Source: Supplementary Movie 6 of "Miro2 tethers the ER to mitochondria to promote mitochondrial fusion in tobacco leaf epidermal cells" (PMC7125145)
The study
The authors transiently express fluorescent fusions of Arabidopsis Miro2 in tobacco leaf epidermal cells and test whether Miro2, and the state of its two GTPase domains, affects mitochondrial form, number, movement and association with the ER.

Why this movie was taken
It is one of a set of comparable movies (marker alone, Miro2 wild type, and two mutants) used to track mitochondria. Here live cells coexpress an inner mitochondrial membrane marker and GFP-AtMiro2 SSNN (S28N and S439N), a double mutant designed to mimic the GDP-bound, inactive form. Single greyscale panel, spinning disc confocal. The channel is not labelled; it is probably the mCherry mitochondrial marker, which was the signal used for tracking. Leaf samples were imaged 2 days after infiltration; actin-depolymerising drug is mentioned only for the optical trapping experiments. 100 frames at 5 frames per second, clock 0 to 19.8 s. Scale bar 2 µm; field about 18 by 14 µm.

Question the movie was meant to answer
How do mitochondria move in cells expressing this Miro2 mutant, and how does that compare with the other conditions?

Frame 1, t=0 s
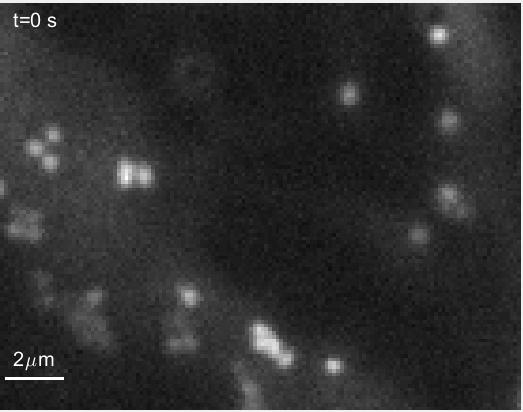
These are mitochondria in the thin cortical cytoplasm of a tobacco leaf epidermal cell, probably seen through their inner-membrane mCherry marker, so the ER, the actin and the GFP-Miro2 mutant itself are out of view. In plant cells generally, mitochondria are many small separate bodies that myosin XI motors and the streaming they drive carry along actin bundles, with pauses where organelles are held or lack a track. Miro is an outer-membrane GTPase with two GTPase domains flanking calcium-binding EF hands. In animals it couples mitochondria to motor adaptors, mostly on microtubules; its part in plant movement is less settled, and yeast Miro also acts at ER contacts. The SSNN mutant is designed to lock both domains in the GDP-like state, so the movie asks whether mitochondria still travel without normal GTPase switching.

At the start, the mitochondria are mostly discrete and roundish, about 0.6–0.8 µm across, some touching as a trio, a pair and a short chain nearly 2 µm long. Whether the chain is one elongated mitochondrion or several abutting ones is unresolved. They lie around a dark central region, probably vacuole, and the fainter ones probably sit out of focus. One frame cannot tell whether any are moving.

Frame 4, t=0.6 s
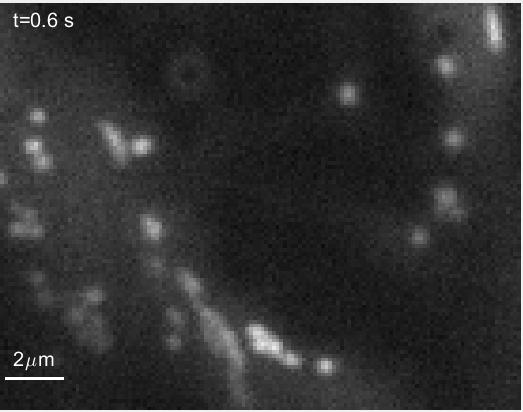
Long-range transport clearly runs in this cell despite the Miro2 mutant. A file of mitochondria, or possibly one very elongated mitochondrion, streams in along the edge of the dark region, its front covering about 4 µm in 0.6 s (roughly 6 µm/s). A single mitochondrion ahead of it travels the same way at about 4–5 µm/s. Exposure smear may lengthen these fast bodies, but probably does not account for the whole 5 µm file.

On the opposite side, mitochondria move the other way at only 1–2 µm/s, and an elongated one has just entered. The bright chain stays almost in place while the file passes within about 1 µm, and others in the interior barely shift. Such contrasts fit myosin-driven traffic on particular actin bundles beside held or trackless organelles, though neither is visible.

One member of the trio moves off, so it is a separate body. In the pair, one mitochondrion abruptly lengthens to about 1.7 µm, either pulled out or smeared as it departs.

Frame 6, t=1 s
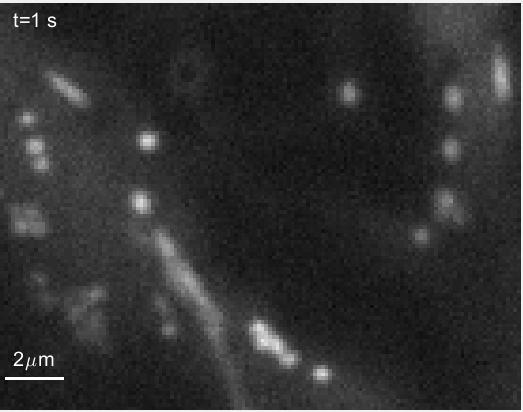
The pair separates completely. The lengthened mitochondrion leaves at about 6 µm/s, while its partner, less than 1 µm away when they part, shifts only about 0.3 µm. Bulk flow alone should carry such close neighbours together, so the runner was probably engaged on an actin track by myosin while its partner was held or trackless. Its 1.5–2 µm length lies along its path and could be mostly exposure smear, which makes the earlier stretching idea less likely.

The single mitochondrion ahead of the file slows from about 3 to 2 µm/s and rounds up, as lessening smear would predict. The file, now nearer 4 µm/s, gains on it. A gap behind the file's front closes, favouring several mitochondria travelling nose to tail.

On the opposite side, earlier put at only 1–2 µm/s, the two rearmost mitochondria now make about 4 and 3 µm/s. They close on one moving at 1 µm/s and a nearly stationary group, so local holding or track loss, rather than a cell-wide block, probably sets speed here.

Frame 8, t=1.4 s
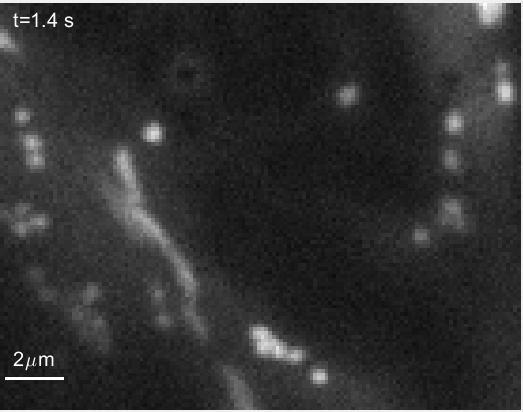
The mitochondrion ahead of the file picks up speed again, from about 2 to 3 and then more than 4 µm/s, as the file's front, at about 6 µm/s, closes on it; by 1.4 s they can no longer be separated. It lengthens as it accelerates, again consistent with exposure smear. Perhaps its motor grip was renewed, or it was swept up in the moving cytoplasm. The file's tail now narrows into segments, and a gap opens before the next elongated body entering behind it, which weakens the idea of one giant mitochondrion. A dimmer stretch diverges beside the front, probably more mitochondria on a neighbouring track or slightly out of focus.

The runner leaves at about 7 µm/s, while its former partner drifts slowly away from the file's path, so passing traffic does not drag it along.

On the opposite side, the rearmost mitochondrion slows to about 1 µm/s and rounds up, the next keeps about 2 µm/s, and the one ahead pauses, then moves on. Speed there changes individually within fractions of a second. Another enters behind them.

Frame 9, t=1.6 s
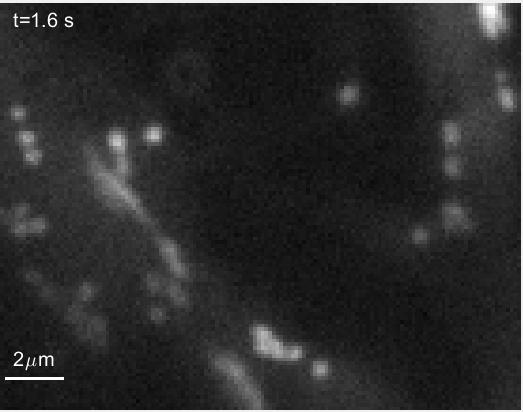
The file forks and breaks up, so its mitochondria travel independently. The leading one, probably the single mitochondrion the file had caught up with, slows from about 4 to 2–2.5 µm/s and rounds up, trailed by a thin dim strand. Its reappearance as a distinct body argues against fusion. The dimmer branch beside it pulls away at roughly 6 µm/s on a diverging path, so the two probably follow different actin bundles, or different depths of the cytoplasm. Behind, a gap widens as the rear segments advance at about 4–5 µm/s, and the next elongated body follows at about 3 µm/s.

Several mitochondria beside the route shift 0.2–0.4 µm the same way, perhaps dragged by the flow, yet the runner's former partner and the trio barely move. That suggests drag is local, or that some mitochondria are held. The runner has left view.

On the opposite side, several mitochondria continue at 1–2 µm/s.

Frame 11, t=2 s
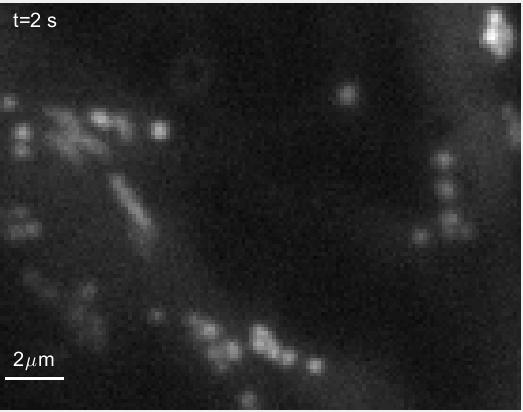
The stream of mitochondria no longer moves as one. The elongated body at its rear advances at about 6 µm/s, then almost halts next to the stationary bright chain and resolves into three or four roundish mitochondria. This shows that it was a smeared cluster, not one long organelle; fission is unlikely, since shape and speed changed together. The mitochondrion behind it also barely moves in the last 0.2 s, so perhaps they share a local hold or a stretch of poor track. Ahead, a streak keeps running at about 5–6 µm/s, so any block is local.

Two mitochondria beside the route seem to join that run, while their neighbour stays put; motor engagement now fits better than passive drag. The dim branch slows and splays into several bodies, and the leader's trailing strand proves to be a second mitochondrion, both moving at about 2–2.5 µm/s.

On the opposite side, a pair approaches the nearly stationary group at about 2 µm/s.

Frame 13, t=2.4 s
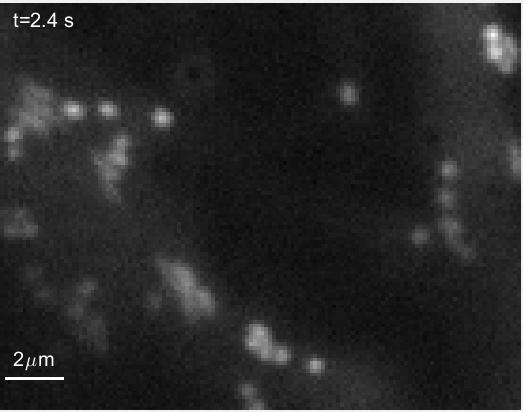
The mitochondrial cluster that had halted beside the bright chain starts again almost at once, so the hold lasted only a few tenths of a second. Its three or four members leave together at about 5 µm/s and smear into one body again, while the chain hardly shifts. A shared actin bundle or a local streaming current could carry them as a group. The neighbour that earlier stayed put shifts about 0.5 µm in the same direction as the cluster comes alongside, so local drag cannot be dismissed as readily as I suggested.

Farther along, the streak slows from about 4.5 to 3 µm/s and separates into several bodies. The leading two mitochondria slow from about 3 to 1.5 µm/s, yet the dim branch runs on at about 4 µm/s. It had therefore not settled into a lasting pause, and slowing differs between neighbouring routes.

On the opposite side, most mitochondria continue at 1–2.5 µm/s, while one beside the column stays nearly fixed. Rapid stop-and-go transport thus persists in this mutant-expressing cell.

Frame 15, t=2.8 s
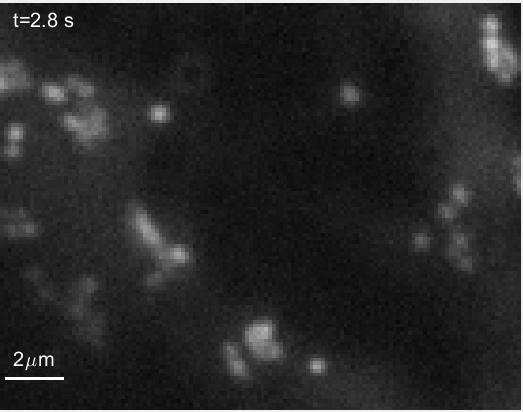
The released cluster travels on as one group, but its mitochondria briefly differ in speed, so they are probably not rigidly bound to one another. An elongated front keeps running at about 5 µm/s, probably lengthened by exposure smear, while a member at its rear drops to about 3–4 µm/s and rounds up, still touching the rest. The dim neighbour follows at 1.5–2 µm/s, too sustained for a single nudge; local flow or an engaged motor could pull it.

A new pair passes within about 1 µm of the bright chain, slowing from roughly 4 to 3 µm/s. One end of the chain draws in slightly, hinting at separate abutting mitochondria rather than one elongated organelle.

Farther along, the leading two mitochondria quicken from 1.5 to 2–3 µm/s as the bodies behind close in at 3–4 µm/s, yet the runner's former partner scarcely moves. On the opposite side, the rearmost mitochondrion gains on its slower neighbour, while a newcomer joins a nearly stationary group, more consistent with local holding than lost motility.

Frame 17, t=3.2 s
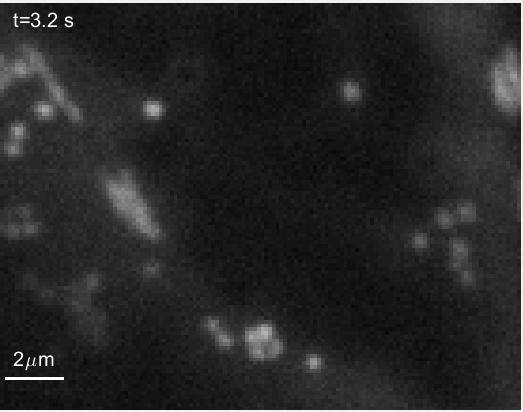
The mitochondria beside the stationary chain are still sorted by local conditions. The released cluster's slower rear member stays with it: the front slows to about 3 µm/s, then the whole group runs at 3–4 µm/s as one broad, probably smeared body, so unequal speeds within it have not pulled it apart.

Farther along, the clump splits. Some members draw into a thin file about 2.4 µm long, as expected if they share one actin bundle, while a round mitochondrion takes a diverging path, slowing from about 3 to 2.4 µm/s.

The passing pair slows to about 2 µm/s, then resumes near 3.5. The chain itself has compacted into a ring-like group of three or four lobes, favouring abutting mitochondria over one elongated organelle, though a folded or ring-shaped one is possible.

On the opposite side, a new group accelerates from about 2 to 4 µm/s and its outlines blur, while one mitochondrion stays fixed.

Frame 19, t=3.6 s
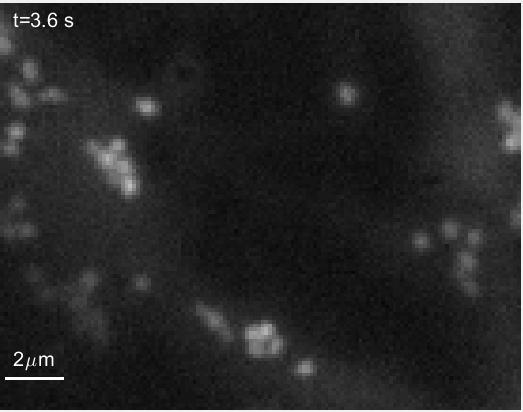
The mitochondria slow together along much of the route, and several bodies that looked continuous separate into individuals. The released cluster drops from about 4.5 to 2.5 µm/s and resolves into four or five lobes, its rear closing on its slower front. The thin file ahead likewise breaks into rounded mitochondria moving at about 2–2.5 µm/s, so it was a smeared train rather than one long organelle.

Beside the stationary chain, the passing pair nearly stops, then restarts as a streak whose front gains about 0.7 µm. A mitochondrion on the chain's far side also starts late, at about 1.5 µm/s. Brief loss and recovery of motor grip, or transient tethering, could explain this. A dim mitochondrion behind the cluster moves away from its path at 1.5 µm/s, so the cluster's flow does not carry everything nearby.

On the opposite side, the fast group slows from about 4 to 3 µm/s and resolves into separate mitochondria. Others move at 1–2.5 µm/s past a neighbour that remains fixed.

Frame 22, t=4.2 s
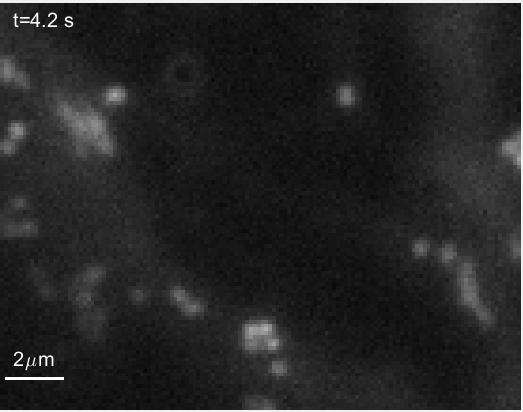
The slowdown along the route was brief, and the mitochondria regain speed individually rather than as one stream. The released cluster creeps at about 1.5 µm/s, then accelerates past 3 µm/s, and its lobes blur together again. It also dims, so some members may be leaving focus. The round mitochondrion about 1 µm to its side does the reverse, slowing from about 2.7 to 1.5 µm/s, so the cluster nearly draws level. Opposite changes this close together are hard to explain by a single bulk current and fit separate motor engagement or separate actin tracks.

The passing streak resolves into two mitochondria moving at 1.5–2 µm/s. The chain stays put, while another mitochondrion reaches its flank at about 1.5 µm/s; contact alone does not show tethering.

On the opposite side, the column speeds up from about 1.3 to 3 µm/s into a smooth file, probably smeared individuals rather than fusion. Its formerly fixed neighbour shifts only 0.2 µm, and the solitary mitochondrion over the dark region remains stationary.

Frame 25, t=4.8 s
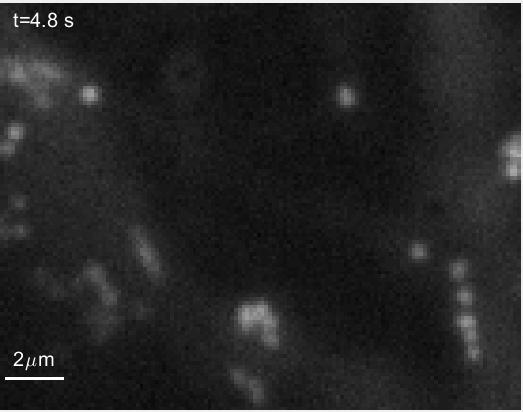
The released cluster and its round neighbour meet, yet each keeps its own motion. The cluster bursts to about 5 µm/s, then runs at 3.5–4 µm/s and splays as it leaves. The round mitochondrion touches or overlaps it, almost stops, then resumes near 2 µm/s as a separate body. Contact therefore leads to neither fusion nor capture, and separate tracks or depths remain likely.

The passing pair accelerates from about 1.5 to 6 µm/s and smears into a streak. A dim mitochondrion roughly 1 µm from its path drifts about 0.5 µm the opposite way, arguing against one uniform current.

The bright chain, so far nearly stationary, now shifts about 0.5 µm along the route and opens from a ring into an arch as the mitochondrion at its flank joins its end. Its hold has loosened, though fusion cannot be judged.

On the opposite side, the column's front slows from about 3 to below 1 µm/s and resolves into beads, confirming it was a file of individuals.

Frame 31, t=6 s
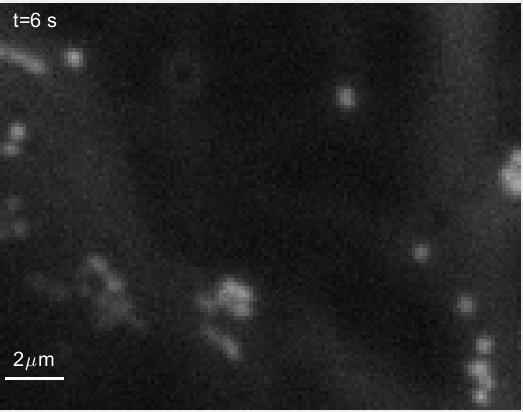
The bright chain now travels, so its earlier immobility was a reversible hold rather than lost motility. It curls up, then moves along the route at about 1.5–2 µm/s in the last 0.4 s. Its trailing lobe swings around the flank and emerges ahead, as a separate abutting mitochondrion would if it gained its own track, although a flexible elongated organelle could also refold this way.

The body beside the chain stays about 1.5 µm long at only 1–2 µm/s, too slow for smear to explain, so it is a truly elongated mitochondrion or a joined pair. The streak peaks near 8 µm/s and passes within about 1 µm of the round mitochondrion. That one had made a 0.7 µm hop beforehand but creeps at about 1 µm/s or less during the pass, which argues for individual engagement over shared flow.

On the opposite side, the column advances at 1–1.5 µm/s and its rearmost member lags. Its neighbour and the solitary mitochondrion remain fixed.

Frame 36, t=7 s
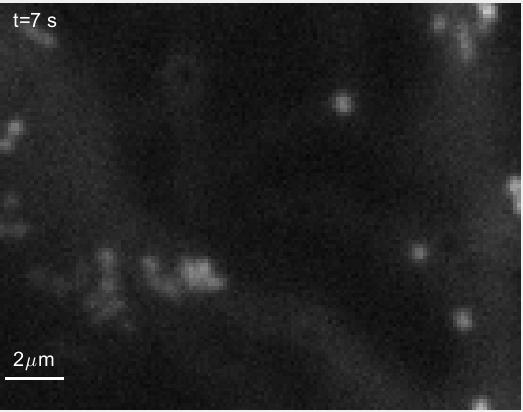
The bright chain sheds its leading lobe and stays mobile. The lobe pulls ahead at about 3–3.5 µm/s and leaves a dark gap, so it was probably a separate abutting mitochondrion. Fission remains possible, since the link was unresolved. The chain advances at about 2 µm/s, drops below 1 µm/s for roughly 0.4 s, then resumes, so its hold loosens and returns rather than ending once.

The elongated mitochondrion quickens to 3–4 µm/s, bends, and slots between chain and lobe. It stays long while moving partly across its own axis, which smear cannot produce. Farther along, a group barely advances while one elongated member swings and resolves into two beads.

The round mitochondrion leaves at 2–3 µm/s only after the streak has gone, again favouring individual engagement.

On the opposite side, the column restarts, reaching about 3.5 µm/s and mostly leaving view, while its rearmost member lags at 0.5 µm/s. A newly entering group also mixes speeds, about 1.5 to 4.5 µm/s.

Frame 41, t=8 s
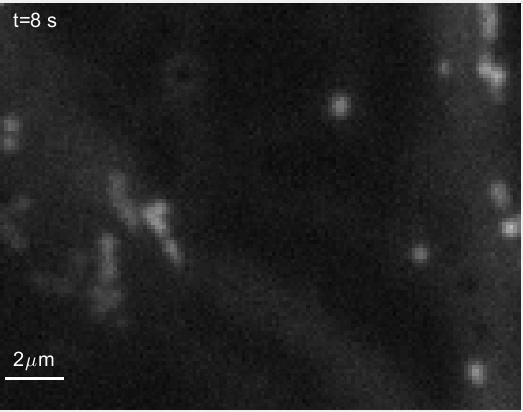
The bright chain unfurls as though one end is pulled while the other is held. It travels at about 3 µm/s as a compact clump, then its rear stays almost fixed for the last 0.4 s while its front advances at about 2, then 1 µm/s, drawing it into a body roughly 2 µm long with a slight waist. A folded tubular mitochondrion now seems a stronger alternative than I allowed, though beads aligning cannot be excluded.

The elongated mitochondrion has caught the shed lobe, and the two now move as one body. They curl together at 1–2 µm/s, then straighten along the route at about 3.5–4 µm/s into a piece about 2 µm long. No separate lobe reappears, so the two have abutted or fused; an inner-membrane marker alone cannot tell which. They pass the group farther along, which moves no more than about 0.6 µm.

On the opposite side, a runner at nearly 7 µm/s overtakes slower neighbours, then drops to about 3 µm/s. Meanwhile, around 7.7 s, three others spread over 10 µm, including the column's laggard, quicken together to about 3–4 µm/s. This hints at a shared pulse of streaming added to individual engagement. The fixed neighbour and solitary mitochondrion do not respond.

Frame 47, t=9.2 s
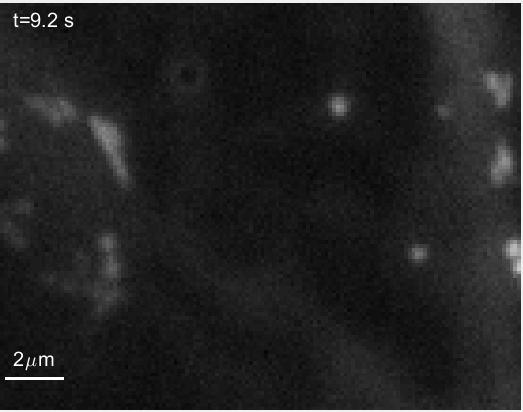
The bright chain breaks away from its hold and travels as one piece, which strengthens the case for a tubular mitochondrion, or at least firmly linked ones. It barely moves at first, then makes about 2–3 µm/s. Its broad head briefly slows while its thin tail catches up at nearly 4 µm/s, and the whole then accelerates to 5–6 µm/s. The head-and-tail shape was already there at rest, so smear did not create it. Pull near the front against drag or residual tethering at the rear would explain it. The elongated mitochondrion ahead runs more steadily at 3–4 µm/s around the same curve, probably on the same actin bundle, while the group beside the route hardly shifts.

On the opposite side, the leading body quickens from about 2 to 3 µm/s as the group behind slows to about 1.5, and a nearby pair slows to about 0.5. The suggested streaming pulse therefore does not persist. The fixed neighbour and solitary mitochondrion remain in place.

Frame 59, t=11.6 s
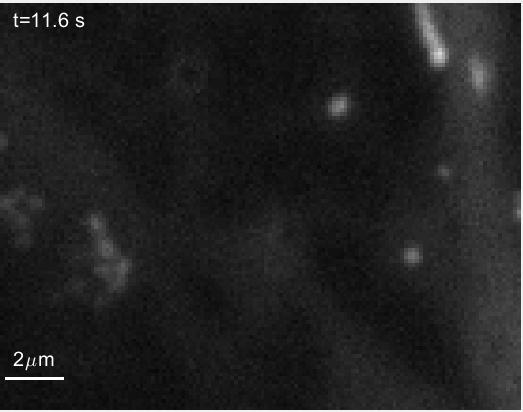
The bright chain stays linked through another fast run, now favouring a single tubular mitochondrion, although tightly bound members remain possible. It keeps a length of about 2.6–2.7 µm while its speed changes from roughly 2.5 to 6, then to about 3 µm/s as it leaves. Exposure smear would have varied with speed. It passes the shorter elongated mitochondrion, which continues at only about 2 µm/s alongside. My suggestion that they shared an actin bundle was therefore probably wrong beyond the bend. The group beside the route only rearranges slightly.

On the opposite side, rear mitochondria at 2–3.5 µm/s close on a nearly halted front, which then restarts at about 1.5 µm/s. Later a body at least 2 µm long enters at about 2 µm/s, too slowly for smear to explain its length, so it is tubular or a close file. Another about 1.5 µm away runs at roughly 5 µm/s, fitting separate tracks. The fixed neighbour and solitary mitochondrion stay put, probably tethered or trackless.

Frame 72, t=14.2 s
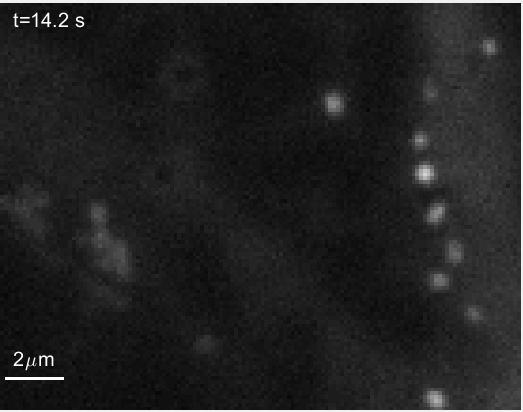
The mitochondrion long held on the opposite side finally leaves, so in this mutant-expressing cell even a hold that allowed only about 0.6 µm of creep in 12.8 s is reversible. It stays put until about 13 s, creeps off at roughly 0.6–1 µm/s as a dim mitochondrion passes within 1 µm, then reaches about 1.6 µm/s. The timing suggests local flow or a shifting actin track helped to free it, though capture of a motor by chance is possible. The solitary mitochondrion remains in place.

The long body that entered there resolves into at least four roundish mitochondria, so it was a close file, not a tubular organelle. They bunch as the brightest drops from about 3 to 0.5 µm/s, then spread out. One departs at about 3.5 µm/s while its former partner manages only about 0.6, again favouring individual engagement. The runner nearby slows from about 7 to below 3 µm/s within a second, then speeds up again to about 8 as it leaves, so its slowing too was a pause.

The original route is almost empty. A dim mitochondrion creeps by at about 0.5–1.5 µm/s, and the group beside it only rearranges slightly.

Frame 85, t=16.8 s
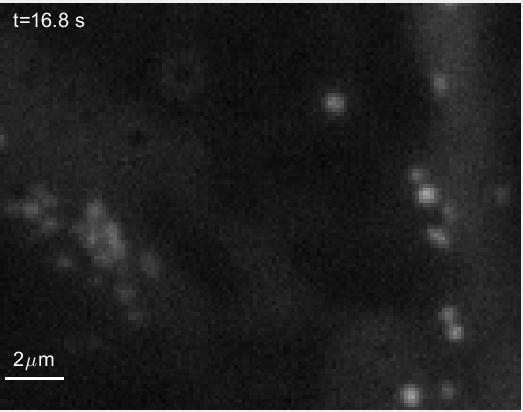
Mitochondria on the opposite side pause and restart almost together, though only along part of the column. At 15–15.6 s the brightest mitochondrion, its small partner and the one ahead stand still, while two dim bodies nearby barely move. After 16 s the three restart at about 0.6–1 µm/s as one dim mitochondrion passes within 1 µm at 2–2.5, the other reaches about 3, and a newcomer enters at about 3 µm/s. The shared timing revives the idea of a streaming pulse, while the differing speeds suggest individual holding or engagement. Farther on, a pair does the reverse: one member rounds the other at about 1.2 µm/s during the pause, then both stop by 16.8 s, so any pulse is local.

On the original route, a dim mitochondrion lingers until about 15.6 s, then accelerates to roughly 3 µm/s toward the stationary group, so that track still supports transport. The group resolves into more beads, possibly through refocusing. The solitary mitochondrion stays put.

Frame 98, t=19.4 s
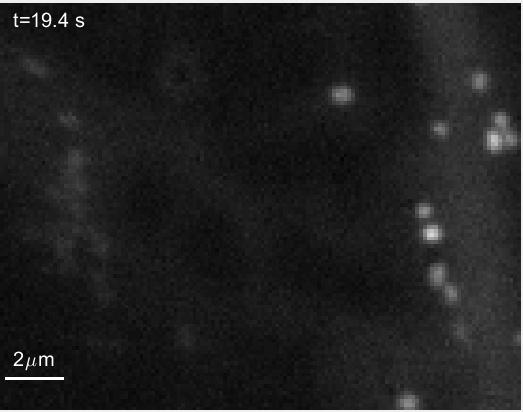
The dim mitochondrion that was approaching along the original route runs past the stationary group, and the group is drawn out behind it. The traveller passes about 1–1.5 µm from the group's centre at 4–5 µm/s around 17 s, slows to about 2, then blurs along its path at nearly 5–6. As it comes alongside, the body of the group, which earlier only rearranged, shifts about 0.7 µm the same way within 0.4 s, and its members then string into a file, one leaving the rest at about 1–2 µm/s. This timing suggests local drag, or an actin bundle that both come to share, so the long hold was at least partly reversible. The whole group also dims, so it is probably shifting depth too. The solitary mitochondrion creeps about 0.4 µm after 18 s, against the direction of the column; it had wandered about as far the other way at 5–8 s, so this is not clear motor transport or release.

On the opposite side, a dim mitochondrion at 2–3 µm/s passes the stalled bright one and its partner. Both lurch about 0.5 µm as it comes alongside, again suggesting local drag. A trio enters at about 2.5 µm/s and slows to 1 without dispersing. The halted pair restarts and leaves.

Stop-and-go transport thus persists with this mutant; any reduction requires the comparison movies.

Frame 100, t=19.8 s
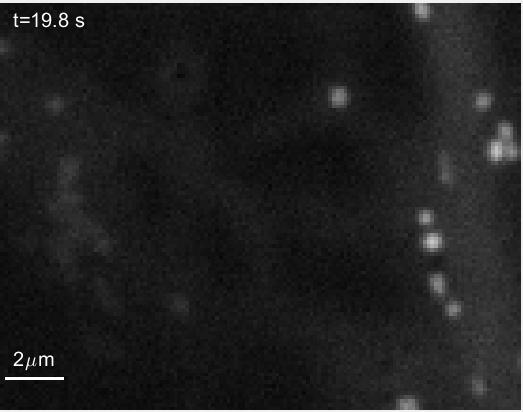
The movie ends with mitochondria still moving at very different speeds along the same column. The first of the two dim mitochondria to pass the bright one, at about 16–17 s, speeds up to about 5 µm/s after a slow stretch. The four bodies behind it continue the same way in a gradient, from about 1.3 µm/s for the second passer, nearest it, to 0.6 for the bright one's partner. The bright pair keeps creeping although the second passer is now more than 2 µm ahead and the first 3–5 µm, so drag from a passer is not the whole explanation; slow local flow or weak motor engagement could sustain the drift. Another dim mitochondrion accelerates from about 3 to 4 µm/s toward them, while the trio keeps its arrangement at about 1 µm/s.

On the original route, the mitochondrion that ran past the group leaves view at about 4 µm/s. Only one member of the group follows clear of the rest, at about 1.5–2 µm/s; the others mostly stay, which favours one-by-one release. A dim newcomer approaches them at about 3 µm/s. The solitary mitochondrion shifts only 0.1–0.2 µm.

Normal Miro2 GTPase switching on every mitochondrion is thus probably dispensable for fast runs here, though endogenous Miro may contribute.

